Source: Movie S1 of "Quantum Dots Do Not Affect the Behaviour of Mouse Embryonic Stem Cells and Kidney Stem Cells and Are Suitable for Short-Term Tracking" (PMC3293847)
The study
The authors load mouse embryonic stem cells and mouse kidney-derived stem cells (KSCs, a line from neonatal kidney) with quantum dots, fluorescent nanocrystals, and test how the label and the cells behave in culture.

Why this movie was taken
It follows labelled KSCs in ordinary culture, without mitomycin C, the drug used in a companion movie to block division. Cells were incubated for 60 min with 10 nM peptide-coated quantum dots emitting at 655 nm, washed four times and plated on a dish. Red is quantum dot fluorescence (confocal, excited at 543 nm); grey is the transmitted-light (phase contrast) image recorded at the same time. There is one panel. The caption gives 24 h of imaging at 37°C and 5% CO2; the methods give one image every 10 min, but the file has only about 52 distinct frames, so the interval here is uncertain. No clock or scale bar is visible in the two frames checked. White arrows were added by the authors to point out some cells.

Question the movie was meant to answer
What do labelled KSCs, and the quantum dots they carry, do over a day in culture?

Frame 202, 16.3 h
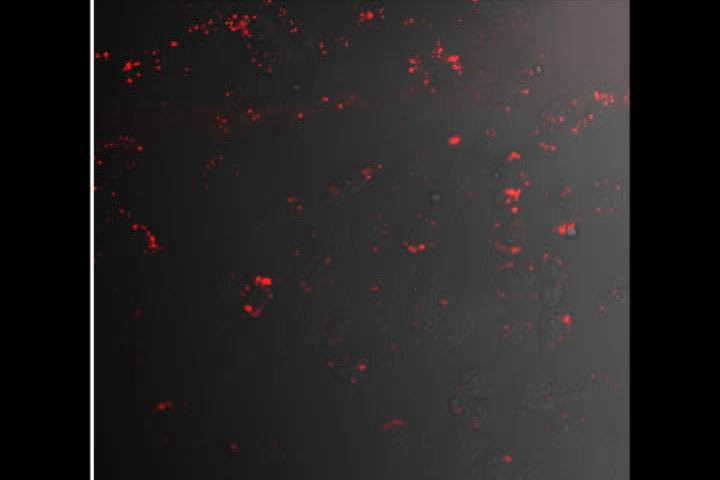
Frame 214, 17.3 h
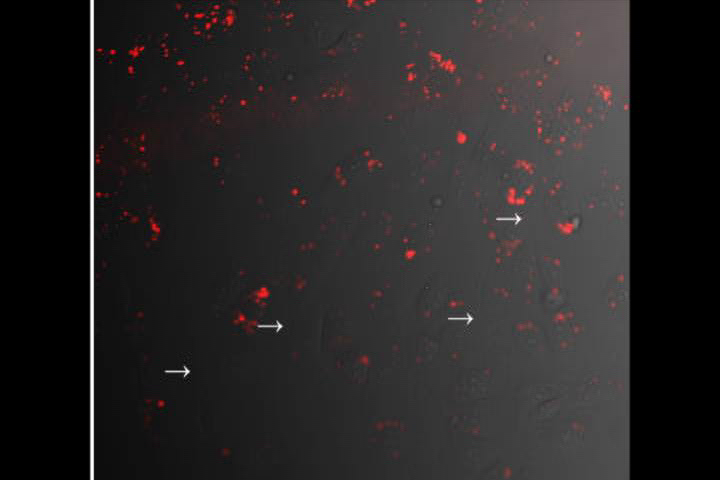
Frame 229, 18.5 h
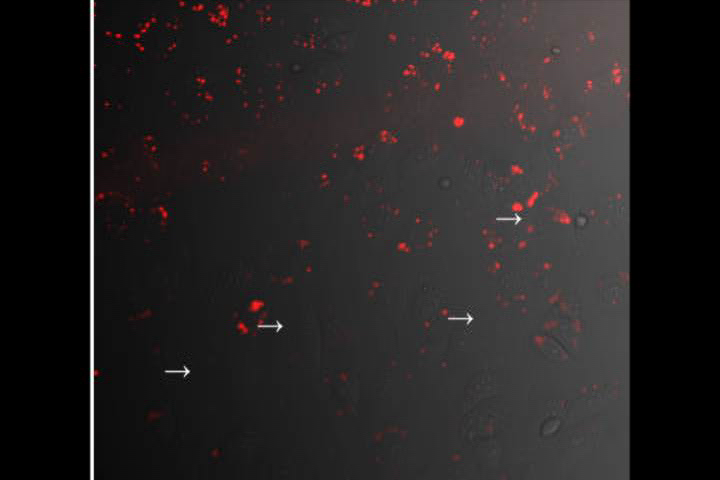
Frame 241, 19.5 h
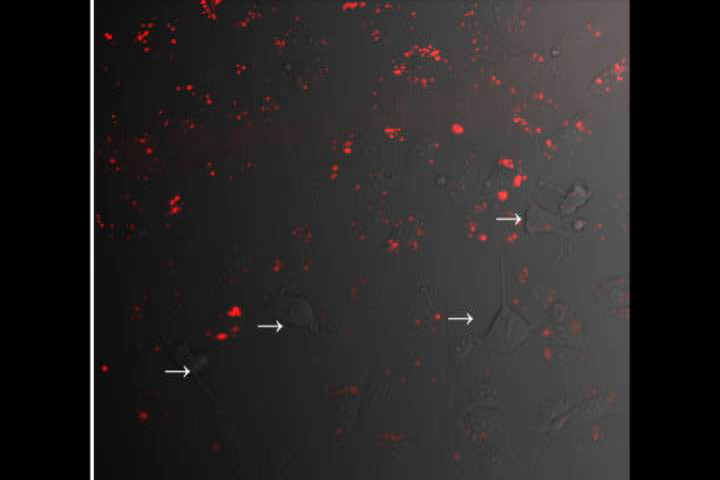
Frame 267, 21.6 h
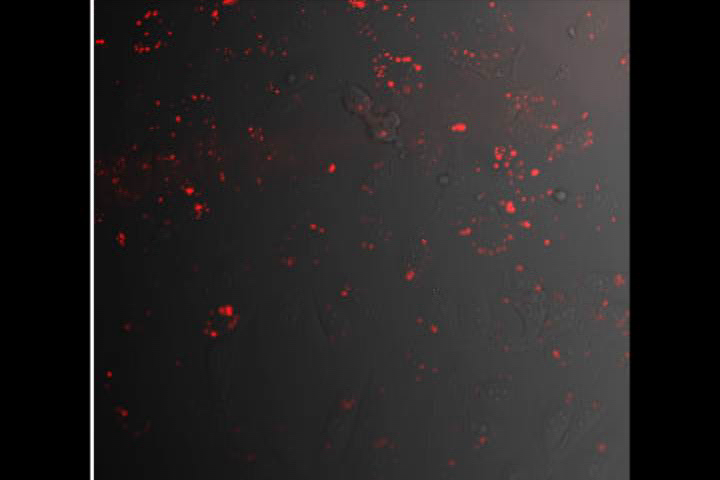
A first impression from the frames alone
Poorly labelled cells at separate sites retract, strand and round almost together. At 18.5 h these sites show almost no cell outlines. By 19.0-19.5 h strongly outlined bodies with long thin strands appear at all four, and by about 20.5 h most have flattened again. Clustering within about an hour is unexpected for an unsynchronised culture. Plating may have partly synchronised the cycle, contraction may have spread between neighbours, or a brief temperature, pH or mechanical disturbance may have acted on the dish. The middle cell and ring cell lie close by and do not round, so a uniform disturbance would have to spare some cells. The authors' arrows draw attention to these sites, so selection could exaggerate the coincidence.

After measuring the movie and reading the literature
Arrowed cells are probably dividing, bunched in time
Four arrowed cells pull in, round up and flatten within about four images; the authors' own caption says such cells are dividing, and although divisions look bunched in this one field, the bunching loses statistical support if neighbouring arrowed cells are relatives.

The cause of the bunching could not be tested: there is no lineage record, chromatin marker, temperature or pH log, or second untreated kidney stem cell field. What follows is about 9 hand-scored events in one field.

The first reader's observation is real. At all four arrowed sites a flat cell gains a contrasted outline or strands, rounds, and is flat or faded again, with the peak at frames 242-248. Three of the four show two bodies; the left site shows only one ball. Five unarrowed events elsewhere look alike, four with two bodies. So 7 of 9 show two bodies, and clear flat daughters are resolved at only one.

These are most likely divisions. The legend says the arrows mark 'some dividing cells' that round up first, and the strands match mitotic retraction fibres. The mitomycin movie is a partial control: 27 of 51 images plus crops revealed no cell that rounded and promptly flattened, but one cell did become a ball with a lobed partner. It then shrank and faded. Prompt recovery, not pairing, is the difference.

Are they bunched? Seven of 9 events fall in 8 of 51 images. If cells are independent, that is unlikely by chance (about 0.002 for the seven two-body events after window correction). But if the left, middle and right cells are relatives, the value is 0.07; if all four arrowed cells are, 0.23; and the five unarrowed events alone give 0.60. The arrows did not create the bunching, since the whole field was scored, but the field itself was chosen and scoring was not blind.

A dish-wide disturbance is disfavoured: sharpness and image shift stay within about 1.4 standard deviations, and the low red area continues a longer decline. Two closely cropped flat neighbour regions did not retract. Temperature and pH remain unknown. Kin synchrony in stromal colonies and synchrony after replating are published and sufficient, but neither was shown to act here.

Poor labelling holds for three of four arrowed cells. Since red at the upper-right site goes from 100 bright pixels to 0 and then returns, rounding can hide label, so the legend's 'all labelled' is not disproved. The true interval is uncertain: 10 min by the Methods, about 28 min by the caption.

Verdict: observation confirmed; its main content is in the legend; bunching is of a known kind and fragile. Low interest.

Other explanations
1. Stage, focus, temperature or pH disturbance, about 5%. For: four sites change within two images; temperature and pH unlogged. Red area in f230-254 runs low (z -0.5 to -1.4) and mean red to z -1.5, but continues a decline that goes lower still at f268-298 (735 px on average). Sharpness z -1.3 to 1.4, frame shift z -0.4 to 0.8. Against: the two flat neighbour regions cropped closely, about (350,410) and (480,400), did not retract; most cells were not scored individually.

2. Contraction spreading between neighbours, under 3%. No force or calcium test possible. Against: 3 of 4 arrowed cells end as two bodies; sites are separated by cells that stay flat.

3. Death or toxic blebbing, about 3%. For: lobed bodies at f191, f248, f268; the similar S2 cell above. Against: arrowed cells are flat again by f254, unlike the S2 cell.

4. Arrow selection producing the bunching, about 15%. For: 5 unarrowed events do not cluster (0.60). Against: scoring the whole field, not just the arrows, still gives 7 of 9 in 8 images.

5. Editing artefact in the arrow segment (f214 to about f257), under 3%. One image there is held 3 frames rather than 6, and one is held 8; otherwise the cadence is regular and images keep changing.

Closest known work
Nearest for the bunching: PMC13473582 (passages opened), human bone marrow stromal colonies with 'avalanches' of synchronised mitoses, needing correlated division times among kin. Same kind of event; there lineages are traced, here they are unknown. Left as new: at most the same thing in one field of kidney stem cells.

PMC3293847 (source; passages opened): the event itself, called division; timing not discussed.

PMC4671069 (passages opened): 3T3 replated from confluence re-enter the cycle together (90% G0/G1 at 0 h; 57% S at 24 h). Prior confluence unknown here.

PMC7614879 (passages opened): mitotic rounding, retraction fibres, respreading in MCF10A; same morphology.

PMC3742022 (passages opened): QDs reach one or both daughters, about half unequal; bears on label only.

PMC10165398 (abstract only): interphase cells losing adhesion also round with retraction fibres, so rounding alone is not proof.

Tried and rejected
Withdrawn from my first version: that all events end in two flat daughters (clear at 1 of 9), and that mitomycin cells show nothing similar (one shows a ball plus lobed partner). Grey-channel shift and texture in the arrow segment were discarded because fixed arrows dominate. The automatic detector finds 3 of 9 events and is set off by persistent round bodies. The early bottom-right pair (f3-f29) was not counted because one member stays a ball to about f41; including it gives p about 0.005 at 8 images.

